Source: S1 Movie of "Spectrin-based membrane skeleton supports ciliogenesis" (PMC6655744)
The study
The authors use genome editing to put human disease-associated mutations into the alpha- and beta-spectrin genes of the nematode Caenorhabditis elegans, and test what spectrin, a membrane skeleton protein, does in cell and body shape and in cilia.

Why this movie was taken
It is the unmutated reference for a set of four embryo movies (alpha- or beta-spectrin, each with and without a disease-associated mutation). One live embryo is filmed, in which the endogenous alpha-spectrin SPC-1 carries GFP at its C terminus (knock-in), so the signal reports where SPC-1 is. Single panel, spinning disk confocal fluorescence with inverted grey scale: darker means more SPC-1::GFP. The printed clock runs from 0 to 60 min, one frame every 2 min; 0 min is the comma stage. The scale bar is given as 5 µm for the matching still images in the paper; the movie caption itself gives no value.

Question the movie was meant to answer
Where is SPC-1 in the embryo, and what, if anything, happens to its distribution and to the shape of the embryo over this hour of development?

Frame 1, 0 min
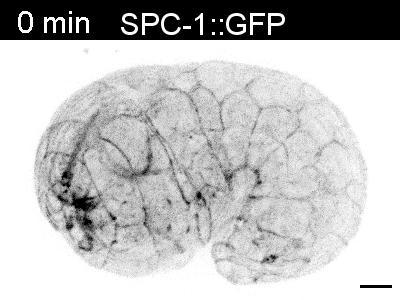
This is a C. elegans embryo at the comma stage, when an epidermis-wrapped ball of cells starts becoming a worm. Inside a rigid eggshell, the embryo can lengthen only by narrowing and folding. From other work, actomyosin contraction, strongest in the lateral seam cells, squeezes the body while circumferential actin bundles and junctions in the neighbouring epidermis transmit the force; body-wall muscle is needed later. Alpha-spectrin SPC-1 pairs with a beta-spectrin (UNC-70 or SMA-1) to form tetramers that crosslink actin beneath the membrane, and embryos lacking SPC-1 fail to elongate fully. Because this SPC-1 is unmutated, the movie asks how the normal spectrin skeleton behaves as the body changes shape.

At 0 min the embryo is still short and thick, with a ventral cleft separating the head from the tail lobe, so elongation has barely begun. SPC-1 traces the borders of large rounded trunk cells lying 3 µm or more inside the body outline, probably gut rather than epidermis, over a weak signal across cell faces. It is densest in clusters and a streak at the front of the head, probably converging membranes or neuronal processes, and in a fainter curved band deeper in the head. The nerve ring starts assembling between the bean and comma stages [PMC5874040], so it could be this band. Fine lines already parallel the dorsal head surface, but no circumferential SPC-1 order is evident.

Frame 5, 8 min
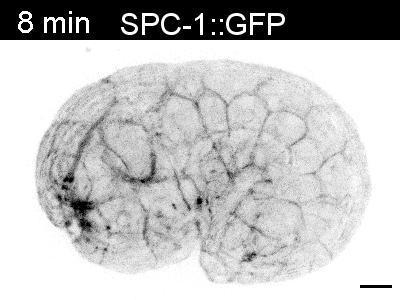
The embryo is starting to lengthen: its tail tip advances about 2 µm (using the paper's 5 µm scale bar) along the underside toward the head, narrowing the ventral cleft, and a dense SPC-1 cluster inside the tail lobe goes about 3 µm the same way. Because the eggshell caps total length, a growing body has to push its tail forward under itself. The row of cells along the trunk shifts about 1 µm toward the posterior bend, as expected if the body is sliding round the fold. The pull is probably early actomyosin contraction in the epidermis, though this movie does not label myosin, and whole-embryo turning could contribute to the shift.

SPC-1 moves with its cells and still outlines most of them as continuous borders, so the membrane skeleton appears to be carried along without large-scale rearrangement; the image at 4 min is blank and reports nothing. Some long borders behind the head fade in their upper part, probably by leaving the focal plane rather than losing spectrin. The dense head clusters, the streak and the curved band persist, so they are stable structures. No clear circumferential order has appeared across the trunk cells.

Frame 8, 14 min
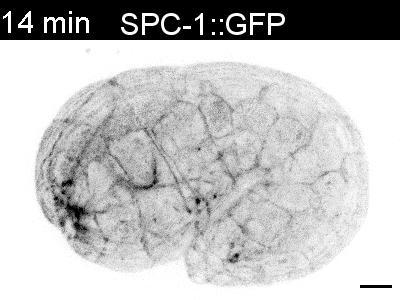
The embryo keeps elongating. Its tail tip slides another 2 to 2.5 µm headward in 6 min, a little faster than before, overlapping more of the ventral cleft. A compact SPC-1 cluster inside the tail lobe travels about as far while the head clusters move under 1 µm, so the tail is truly advancing, which weakens whole-embryo turning as the full explanation. Epidermal contraction remains the likely driver, with spectrin probably helping the cortex bear the load.

SPC-1 now gives a finer, more diffuse signal across several dorsal head and trunk cell faces, while many borders, and the head streak, look weaker. The optical section probably now grazes cell surfaces; recruitment to the cortex is possible but would not explain the weaker borders by itself. A thin, paired SPC-1 line behind the head doubles or more in visible length between 10 and 12 min. The same line was visible at full length at 0 to 2 min, so a slender cell or a border between cells has come back into focus rather than grown. Fine SPC-1 lines run parallel to the surface along the dorsal head and, faintly, the posterior bend, which is not a circumferential pattern.

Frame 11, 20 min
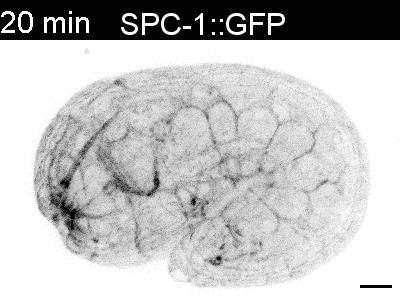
The embryo keeps elongating at about its earlier pace: the tail tip gains roughly 2.5 µm headward over these 6 min, and the SPC-1 cluster inside the tail lobe travels with it. Trunk cells shift about 1 µm toward the posterior bend, while the front of the head stays nearly fixed. The shallow dorsal notch also smooths out, probably because epidermal tension rounds the back as the body narrows, though a slight roll could do the same.

The diffuse SPC-1 signal on dorsal head cell faces fades while the head streak and trunk borders sharpen again, as expected when the optical section changes and not of lasting recruitment to the cortex. The paired line behind the head also breaks up, fitting a slender cell or border leaving focus. The curved SPC-1 band deeper in the head, present since 0 min, becomes more extensive, perhaps as neuronal processes or pharyngeal membranes pack together there or as more of it enters focus. SPC-1 remains mainly at borders, with no convincing circumferential order.

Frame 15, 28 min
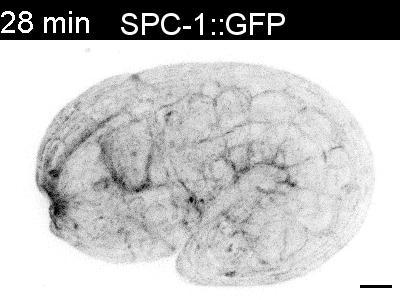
The embryo keeps elongating until 26 min, then abruptly shifts its position. The tail tip gains roughly 2 µm headward in those first 6 min, carrying its SPC-1 cluster along, so the epidermal squeeze continues at about its earlier pace. Between 26 and 28 min the tip appears about 3 µm further back, the nose and a dorsal surface spot swing about 2 µm dorsally and back, and the row of large trunk cells gives way to different outlines. Tissue would not shorten and rearrange this fast; the embryo probably rolled or twitched, perhaps through early muscle activity, though a focus shift could contribute. In other work muscle joins in at about 1.7- to 1.8-fold [PMC11189629].

SPC-1 stays dense at the nose, where sensory endings and pharyngeal membranes probably converge, and in the curved deeper head band. Both persist through the shift, supporting stable enrichment. The large trunk cells lay several micrometres inside the body outline before they were lost from view, so many are probably gut. A section this deep would show little of any circumferential SPC-1 order in the epidermis, so its apparent absence remains inconclusive.

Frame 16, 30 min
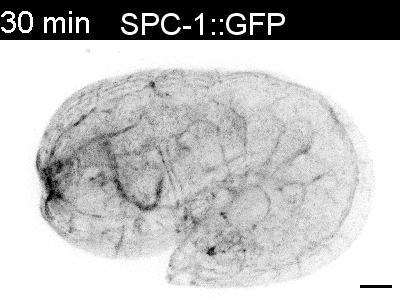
The embryo is changing position again, so rolling or early muscle twitching probably dominates this interval rather than steady elongation. The curved SPC-1 band in the head moves about 3 µm ventrally and posteriorly in 2 min and a dorsal spot shifts about 3 µm posteriorly, while the dense nose patch shifts 1 to 2.5 µm, mostly dorsally. Inner and outer parts of the head thus move differently, as in a twist. The tail tip regains about 1.5 µm headward, supporting the view that its pullback at 28 min was not true shortening. Its outline also changes, so this is a poor measure of growth.

The band keeps its U shape and density while being displaced, so SPC-1 is held in a coherent structure, probably the forming nerve ring, whose packed neuronal membranes would be rich in spectrin. The thin paired line reappears behind it, as expected for a structure re-entering focus. A new SPC-1 line follows the posterior bend inside a fainter rim, perhaps an epidermal or body-wall boundary brought into view. No circumferential order is clear.

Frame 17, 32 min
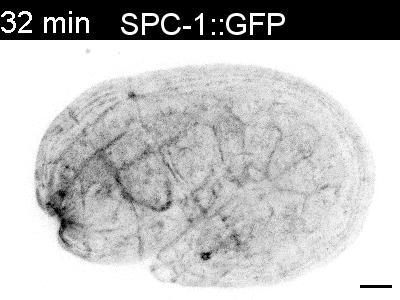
The head now bends ventrally, probably because the first body-wall muscle contractions are adding quick, reversible movements to the slower epidermal squeeze. The nose dips about 4 to 5 µm in 2 min. Ventral head borders and the curved SPC-1 band shift about 2 to 3 µm toward the tail, while the dorsal spot moves over 3 µm forward, reversing its previous shift. These opposite movements fit the head pivoting, which a simple roll about the body axis would not explain, though some roll may be superimposed. The tail tip reaches about 2.5 µm further headward, but its SPC-1 cluster moves only half as far, so not all of this is growth.

SPC-1 stays dense at the nose and along the band through this bending, so these assemblies withstand rapid deformation. The band's upper edge is clearer, making a nearly closed outline; a nerve-ring identity remains possible, but a pharyngeal or cell-group boundary would also fit. The line at the posterior bend disappears, probably by leaving focus.

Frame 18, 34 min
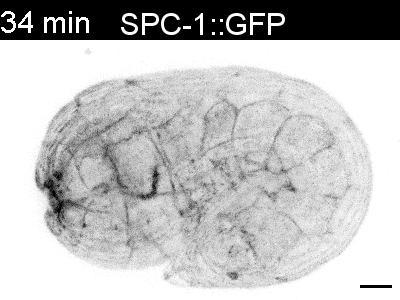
The head swings back dorsally, reversing most of the ventral bend seen at 32 min, as expected when an early muscle contraction relaxes or the opposite side contracts. The nose rises 2 to 3 µm in 2 min, and the curved SPC-1 band moves about 3 µm forward and dorsally. Meanwhile the tail tip slips back about 2 µm. Head and tail thus move apart, so the tail gain at 32 min was largely reversible movement. The deep SPC-1 cluster in the tail is no longer seen; a smaller spot lies about 5 µm away, close to the ventral surface. That is much further than the tail tip moved, so it is more likely a second structure rolled into view than the same cluster displaced. Roll must contribute, because many trunk outlines change too.

SPC-1 remains dense at the nose, where a fine strand now runs inward, perhaps sensory processes or a pharyngeal border. The band keeps its cup shape; its posterior limb looks denser, probably because it lies more squarely in focus. Large dorsal trunk cells, possibly gut, are clearly outlined again beside a patchwork of smaller profiles, so their borders kept SPC-1 while out of view. No circumferential order is evident at this depth.

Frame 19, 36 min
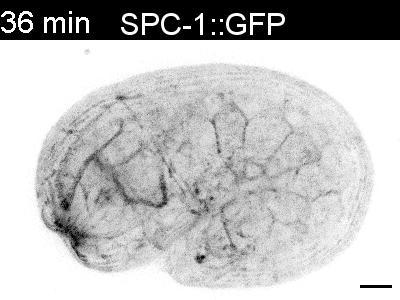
The head bends ventrally again, probably because the body-wall muscles are now contracting repeatedly. The nose swings about 5 µm in 2 min, toward the ventral side and tail. That undoes the dorsal swing at 34 min and repeats the bend at 32 min, so this bend, release and bend again fits alternating contraction better than steady epidermal squeezing. Inside the tail, the deep dense SPC-1 cluster returns within 1 µm of where it lay at 32 min while the tail outline barely advances. The tail has therefore gained almost nothing since then; the surface spot of 34 min has simply rolled out of view.

SPC-1 remains dense at the nose and along the cup-shaped band, which shifts only about 2.5 µm at its posterior corner, as expected closer to the pivot. A continuous SPC-1 line now runs from the nose to the band's anterior corner and beyond. Sensory dendrites pass a nerve ring in this way on their route from the nose to cell bodies behind it, so this fits a nerve ring, although a pharyngeal boundary is not excluded. Large trunk cells keep SPC-1 at their visible borders, again without clear circumferential order at this depth.

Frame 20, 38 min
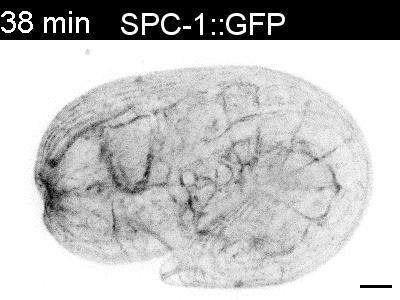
The head swings back dorsally and forward, undoing the bend at 36 min, as expected if body-wall muscles are contracting and relaxing in turn. The nose travels about 6 µm in 2 min, and the bottom of the cup-shaped SPC-1 band follows by about 4 µm. In other work contractions recur roughly every 40 s once muscle is active [PMC11189629], so if that rate applies here one 2 min step may span several and these swings are not single cycles. The tail tip hardly changes. Extensive changes in trunk outlines, including new small rounded profiles near the fold and the loss from view of the deep tail cluster, suggest that the body also rolled.

SPC-1 stays concentrated at the nose. Two SPC-1 lines run back from it, one dorsal and one near the midline, enclosing a spindle-shaped region in front of the band; they may be pharyngeal borders or sensory process bundles. A nerve ring remains possible for the band itself. Fine parallel SPC-1 striations persist along the dorsal head, roughly lengthwise as they have been from the start, and a new set appears near the inner fold. The fold set could be circumferential, but its orientation is too uncertain here to call.

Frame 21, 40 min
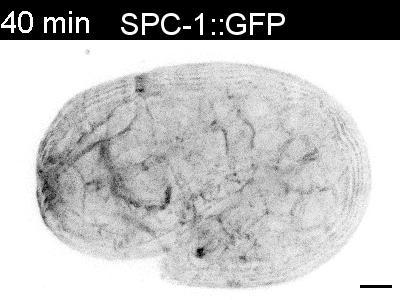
The body rolls or twists again, probably through continued muscle contraction, with no measurable gain in length: the tail tip is nearly unchanged while most trunk outlines are replaced. The nose stays almost still, yet the ventral posterior corner of the curved SPC-1 band moves about 4 to 5 µm toward the tail and ventrally. Its dorsal anterior end moves only about 2 µm, so the band tilts and its anterior limb looks longer. Rotation explains this more easily than new assembly. The tail now shows two SPC-1 clusters at once, a dense deep one and a fainter one near the ventral surface about 7 µm away, so the tail holds at least two such structures.

Fine SPC-1 lines parallel to the surface persist along the dorsal head and become bold, wavy rows around the posterior bend. They run mostly lengthwise, which argues against circumferential spectrin bundles here. They may be muscle or epidermal borders, or folds made by contraction. However, the dorsal spot is drawn into a short ladder spanning about 2 µm, as if caught at several positions, and the lines crowd toward the surface, so one curved body-wall membrane recorded at several depths or while moving could also give repeated rows.

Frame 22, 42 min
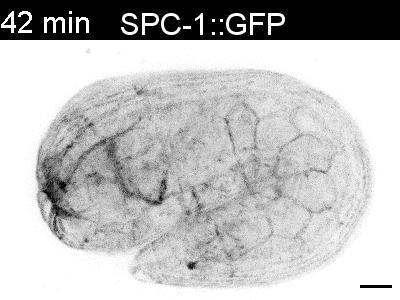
The tail pushes headward while the body again shifts or rolls, so this gain mixes elongation with muscle-driven movement. The tail tip reaches about 4.5 µm further forward in 2 min and now looks tapered, but its dense SPC-1 cluster moves only about 1 µm headward and 2 µm ventrally. That mismatch, and a pace well above the earlier squeeze, suggest much of the change is the tapered tip rotating into view. The head's ventral side lifts and the back flattens slightly, while the curved band shifts only about 1 µm.

SPC-1 continuously outlines large polygonal trunk cells that follow the fold in roughly two rows, strengthening the gut interpretation. The wavy rows at the posterior bend become smoother, as contraction folds would on relaxing, though a new optical section could do this too. Lengthwise lines persist along the back. At the nose, SPC-1 strands now diverge around a pale gap, perhaps the forming mouth or sensory endings. Circumferential order is still not evident.

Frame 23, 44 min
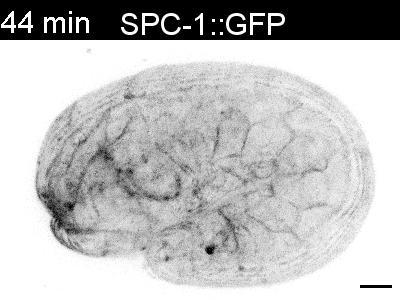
The head bends ventrally again while the tail slips back, so muscle contraction, probably with some roll, still dominates over steady lengthening. In 2 min the dense SPC-1 patch at the nose drops about 3 µm, the dorsal spot moves about 2 µm forward, and the posterior part of the curved band shifts 2 to 3 µm toward the tail. This repeats the pivoting pattern of 32 and 36 min. The tail tip loses about 2 µm and looks blunter, and its deep SPC-1 cluster retreats almost 4 µm, supporting the view that much of the 42 min gain was rotation.

The band's sharp posterior corner becomes a rounded loop without obvious loss of SPC-1, perhaps because bending relaxes it, or because a different section is in view. It stays joined to the nose by a continuous line, as sensory processes reaching a nerve ring or a pharyngeal boundary would be. Nested SPC-1 arcs, under about 1 µm apart, line the ventral lip of the nose on the inner side of the bend; they may be compressed surface folds or cortical bands. Gut-like cell borders fade unevenly, probably through focus, and circumferential order remains absent at this depth.

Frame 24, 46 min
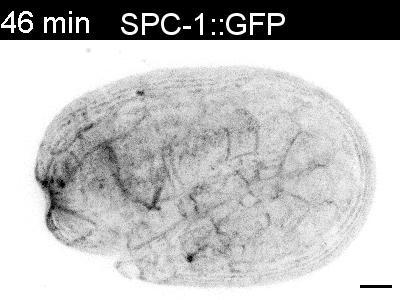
The head swings back dorsally while the tail slides headward, another reversal best explained by muscles contracting and relaxing, with some elongation beneath. In 2 min the dense SPC-1 spot at the nose rises about 3.5 µm and the dorsal spot moves back about 2 µm, undoing the pivot at 44 min. The tail tip gains about 4.5 µm and passes its 42 min position. Its SPC-1 cluster travels only about 3 µm headward, roughly recovering the last retreat, so part of the tip's gain is probably the pale, narrow tail end rotating into view.

The band's rounded loop again becomes a sharp corner with a short, dense posterior limb, so the rounding was reversible, whether through deformation or a change of section. SPC-1 now lines a shallow indentation at the nose, with strands running inward, perhaps the forming mouth. Gut-like borders are redrawn, consistent with roll. Fine lines still follow the posterior bend lengthwise, without clear circumferential order.

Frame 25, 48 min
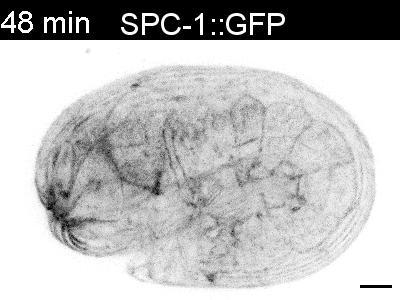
The head bends ventrally once more while the tail slips back, extending the alternating movement that probably reflects body-wall muscle contraction. In 2 min the dense SPC-1 at the nose drops about 3 µm and the dorsal spot shifts about 1.5 µm, partly forward. The tail tip loses nearly 2 µm. The deep tail cluster disappears and the smaller spot near the ventral surface is seen instead, so different tissue has rolled into view. The band's posterior corner rises about 2.5 µm, so simple pivoting is not enough and the body probably also twists or rolls.

The nested SPC-1 arcs beneath the nose, already present at 44 min, are now bolder and reach further back, roughly 0.5 to 1.5 µm apart, as the nose indentation disappears. They lie on the inner side of the bend, so they may be compressed surface folds, although epidermal borders, fine cortical bands or one curved membrane caught at several depths would also fit. Similar lines around the posterior bend are more prominent and still follow the outline rather than circling the body. The band keeps its dense corner, and the paired line behind it is clear again.

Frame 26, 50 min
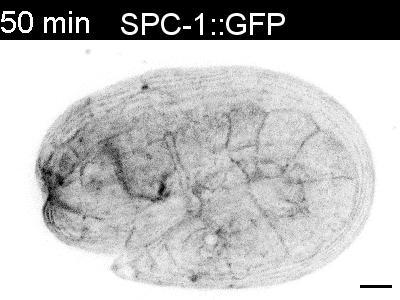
The head swings back dorsally while the tail slides headward, the reverse of 48 min, so muscle contraction and relaxation probably still drive most of the movement. In 2 min the nose rises about 3.5 µm and the dorsal spot moves about 1.5 µm posteriorly. The tail tip and the SPC-1 spot near the ventral surface of the tail both advance about 2.5 µm. This matching displacement suggests the tail slid as a unit, unlike at 42 min, but how much is lasting elongation remains unclear.

The nose indentation returns, lined by dense SPC-1. The nested arcs persist on its ventral lip, now roughly half as far apart. Release of the bend should have smoothed simple compression folds, so that explanation weakens, although the indentation itself could crowd them; cortical bands or epidermal borders seen edge-on remain possible. The curved band's anterior limb steepens while its posterior corner stays dense, so the assembly tilts without obvious loss of SPC-1. Fine lines along the back still run mostly lengthwise.

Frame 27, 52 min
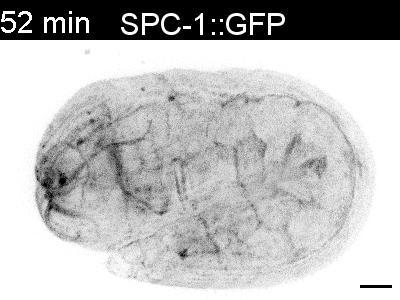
The embryo rolls or twists, probably through continued muscle contraction, because inner and outer tissues move differently while the nose stays nearly fixed. In 2 min the curved band's posterior corner sinks about 2.5 µm ventrally and the paired line behind it about 4 µm, but the band's dorsal anterior end hardly moves. In the tail the ventral-surface spot gives way to the deep cluster, which lies only 1 to 1.5 µm headward of where it was at 46 min. The tail tip gains about 1 µm or less, so this is little elongation.

A continuous SPC-1 line now follows the back and posterior fold about 3 µm inside the body outline, replacing the fine surface lines; it is probably a boundary between gut-like cells and the body wall brought into focus. A dense spot sits on this line, behind and deeper than the dorsal surface spot, which is now faint. The nested arcs beneath the nose vanish, leaving their identity open. SPC-1 lines reach the band's dorsal end from the nose and continue behind it, fitting pharyngeal borders or sensory processes passing a nerve ring. Circumferential order is still not evident.

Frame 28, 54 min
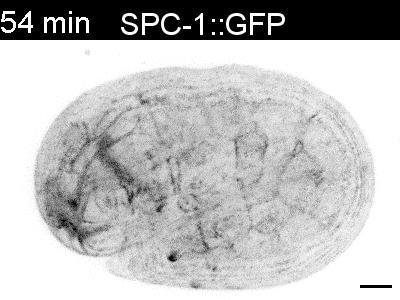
The head bends ventrally again, probably because ventral body-wall muscle contracts or dorsal muscle relaxes. In 2 min the dense SPC-1 at the nose drops 4 to 5 µm, repeating the pivot seen at 44 and 48 min. A dorsal spot is seen about 4.5 µm ahead of the denser spot of 52 min, but two dorsal spots were present then, so this distance is not a secure movement. A gut-like cell in the mid-trunk moves only about 1 µm, so this is mainly local bending, with some twist. The tail tip hardly gains, and its deep SPC-1 cluster shifts only about 1.5 µm headward, giving little evidence of elongation; the ventral-surface spot is visible in the same image.

The curved SPC-1 band now looks like a thick, straight oblique strap, with strands from the nose meeting its dorsal end. That arrangement fits a nerve ring receiving sensory processes better than a simple cell boundary, though pharyngeal membranes remain possible. Fine SPC-1 lines, under 1 µm apart, replace the deeper line around the posterior bend, probably because the section now catches more superficial tissue. They run lengthwise here, so circumferential order is still unconfirmed.

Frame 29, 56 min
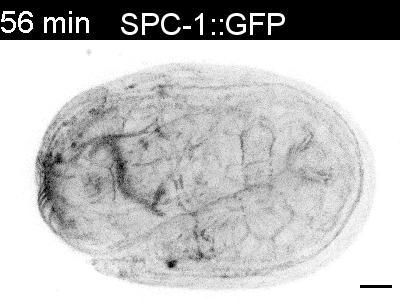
The head swings back dorsally, so the ventral muscle bend at 54 min was released or the dorsal side contracted. In 2 min the dense SPC-1 at the nose rises roughly 6 to 7 µm; the dorsal spots are too faint to follow reliably. The tail tip gains 2 to 3 µm headward, but its deep SPC-1 cluster barely moves, so roll or a thin tip entering focus could account for much of that gain.

The straight SPC-1 strap is a curved cup again, so its straightening was a reversible bend or change of section. A continuous SPC-1 line from near the nose meets its dorsal end and runs on behind, still compatible with sensory processes at a nerve ring or with pharyngeal borders. Fine parallel striations, under 1 µm apart, reappear at the ventral nose surface with the head unbent, further weakening simple compression folds; cortical bands are possible. SPC-1 also marks the boundary between trunk and folded tail, while the deeper line around the posterior bend returns.

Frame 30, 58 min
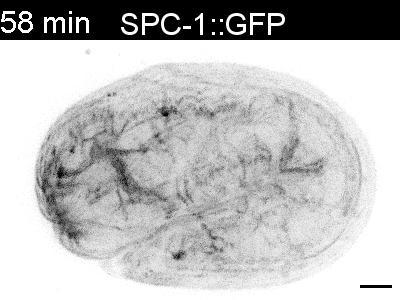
The head bends ventrally again, probably through alternating body-wall muscle contraction, with some roll because many trunk borders are replaced. In 2 min the dense SPC-1 spot at the nose drops about 2 µm, and the ventral side of the head bulges against the tail. The tail tip slips back roughly 2 to 3 µm, and its SPC-1 cluster shifts about 1.5 µm in the same direction and inward, so much of the 56 min gain was reversible.

The curved band opens into a straighter, oblique strap but stays dense. A thick SPC-1 strand now joins the nose spot to its dorsal end, where several other strands also converge. This fits sensory processes entering a nerve ring, though pharyngeal borders remain possible. Near the posterior fold, two separate SPC-1 segments now meet as a sharp V, probably membranes between gut-like cells turned into focus rather than newly assembled. The striations beneath the nose are lost from view, and circumferential order remains unconfirmed.

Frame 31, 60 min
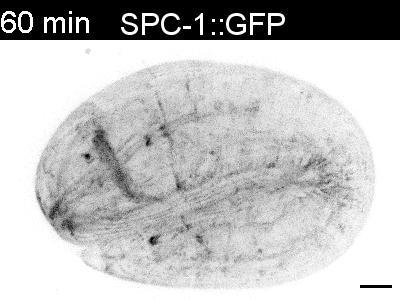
The embryo ends the hour close to twofold: its tail tip now lies almost beneath the nose. In the last 2 min its deep SPC-1 cluster gains about 4.5 µm headward and inward, and the tip about 2 to 5 µm, its pale end having been faint at 58 min. That is far faster than the early squeeze, so this interval is mostly muscle-driven sliding or roll, added to real elongation since the comma stage. Trunk outlines are replaced again, and the gut-like V is lost from view.

SPC-1 stays dense in the oblique strap and in two patches at the nose, still fitting a nerve ring and converging sensory endings. Many fine SPC-1 lines now run lengthwise along the trunk-tail boundary, perhaps body-wall or epidermal borders. At the inner fold, short lines fan out; circumferential cortical bands should radiate this way around a bend, but compression wrinkles would too. Over the hour, SPC-1 remains a membrane-associated skeleton carried along by shape change; wholesale relocalization is not evident, and circumferential order remains unproven.

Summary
The embryo lengthens inside a rigid eggshell, so its tail must fold forward beneath the head. In other work, epidermal actomyosin contraction starts elongation and muscle joins at about 1.7- to 1.8-fold [PMC11189629]; SPC-1 then helps stabilise the actin cables that each muscle contraction shortens [PMC7151205]. Neither myosin, actin nor muscle is labelled here.

At 0 min the comma-stage embryo has a deep ventral cleft, and SPC-1 outlines large, probably gut, cells, dense head clusters and a curved head band. Until about 26 min the tail slides steadily headward, about 9 µm at 0.3 µm per min. At 28 min the head swings dorsally and the trunk outlines change, and from 32 min the head repeatedly bends and recovers while the body probably rolls, consistent with early muscle activity. One image every 2 min is too slow to count contractions. The tail gains further between 40 and 60 min despite reversals. By 60 min its tip lies nearly beneath the nose, about 20 µm from its start (5 µm scale bar), and the embryo is near twofold. SPC-1 remains at cell borders, the nose and the head band throughout.

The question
The movie answers partly. SPC-1 is found mainly along cell borders, with weaker signal across cell faces and enrichment at the nose and in a head band or strap (0, 30, 50, 60 min). The shape change is clear: tail and head come to overlap, although rolling inflates some intervals. The distribution answer is less certain. Lines parallel to the surface are present along the dorsal head from the start, around the posterior bend faintly from 8 to 14 min and boldly from 40 min; the band looks like a dense strap at 54 and 60 min. Rolling and changing focus could explain these differences, so relocalization is neither shown nor excluded. Circumferential SPC-1 order is unproven; the fan of short lines at 60 min is only suggestive.

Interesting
1. The curved SPC-1 band keeps its density through repeated bending, and strands from the nose meet its dorsal end and run on behind. It is probably the nerve ring, with spectrin supporting packed neuronal membranes. In the matching GFP::UNC-70 embryo a similar band is crossed by a thick bundle from the nose, as sensory dendrites would cross a nerve ring. I am fairly confident; pharyngeal borders are the alternative. A pan-neuronal membrane marker and a pharyngeal marker would distinguish them.

2. Fine SPC-1 lines follow the body outline for most of the hour and run along the trunk-tail boundary at 60 min, mostly lengthwise. As the body narrows, surplus epidermal membrane might fold lengthwise; muscle borders are equally possible. The lines often crowd toward the surface, and at 40 min a dorsal spot is drawn into a ladder, so some may be one curved membrane recorded at several depths or while moving. Confidence is low. Fast three-dimensional imaging with epidermal-membrane and muscle markers, with and without muscle contraction, would test this.

3. The tail contains at least two SPC-1 clusters, seen together at 40 and 54 min: a dense deep one and a fainter one near the ventral surface. Rolling brings one or the other into view (the surface one at 34, 48 and 50 min), so apparent jumps of 4 to 6 µm are swaps and not movement. They may be hindgut membranes or tail sensory neurons; the identity is a guess. Cell-specific markers and continuous volumetric tracking would help.

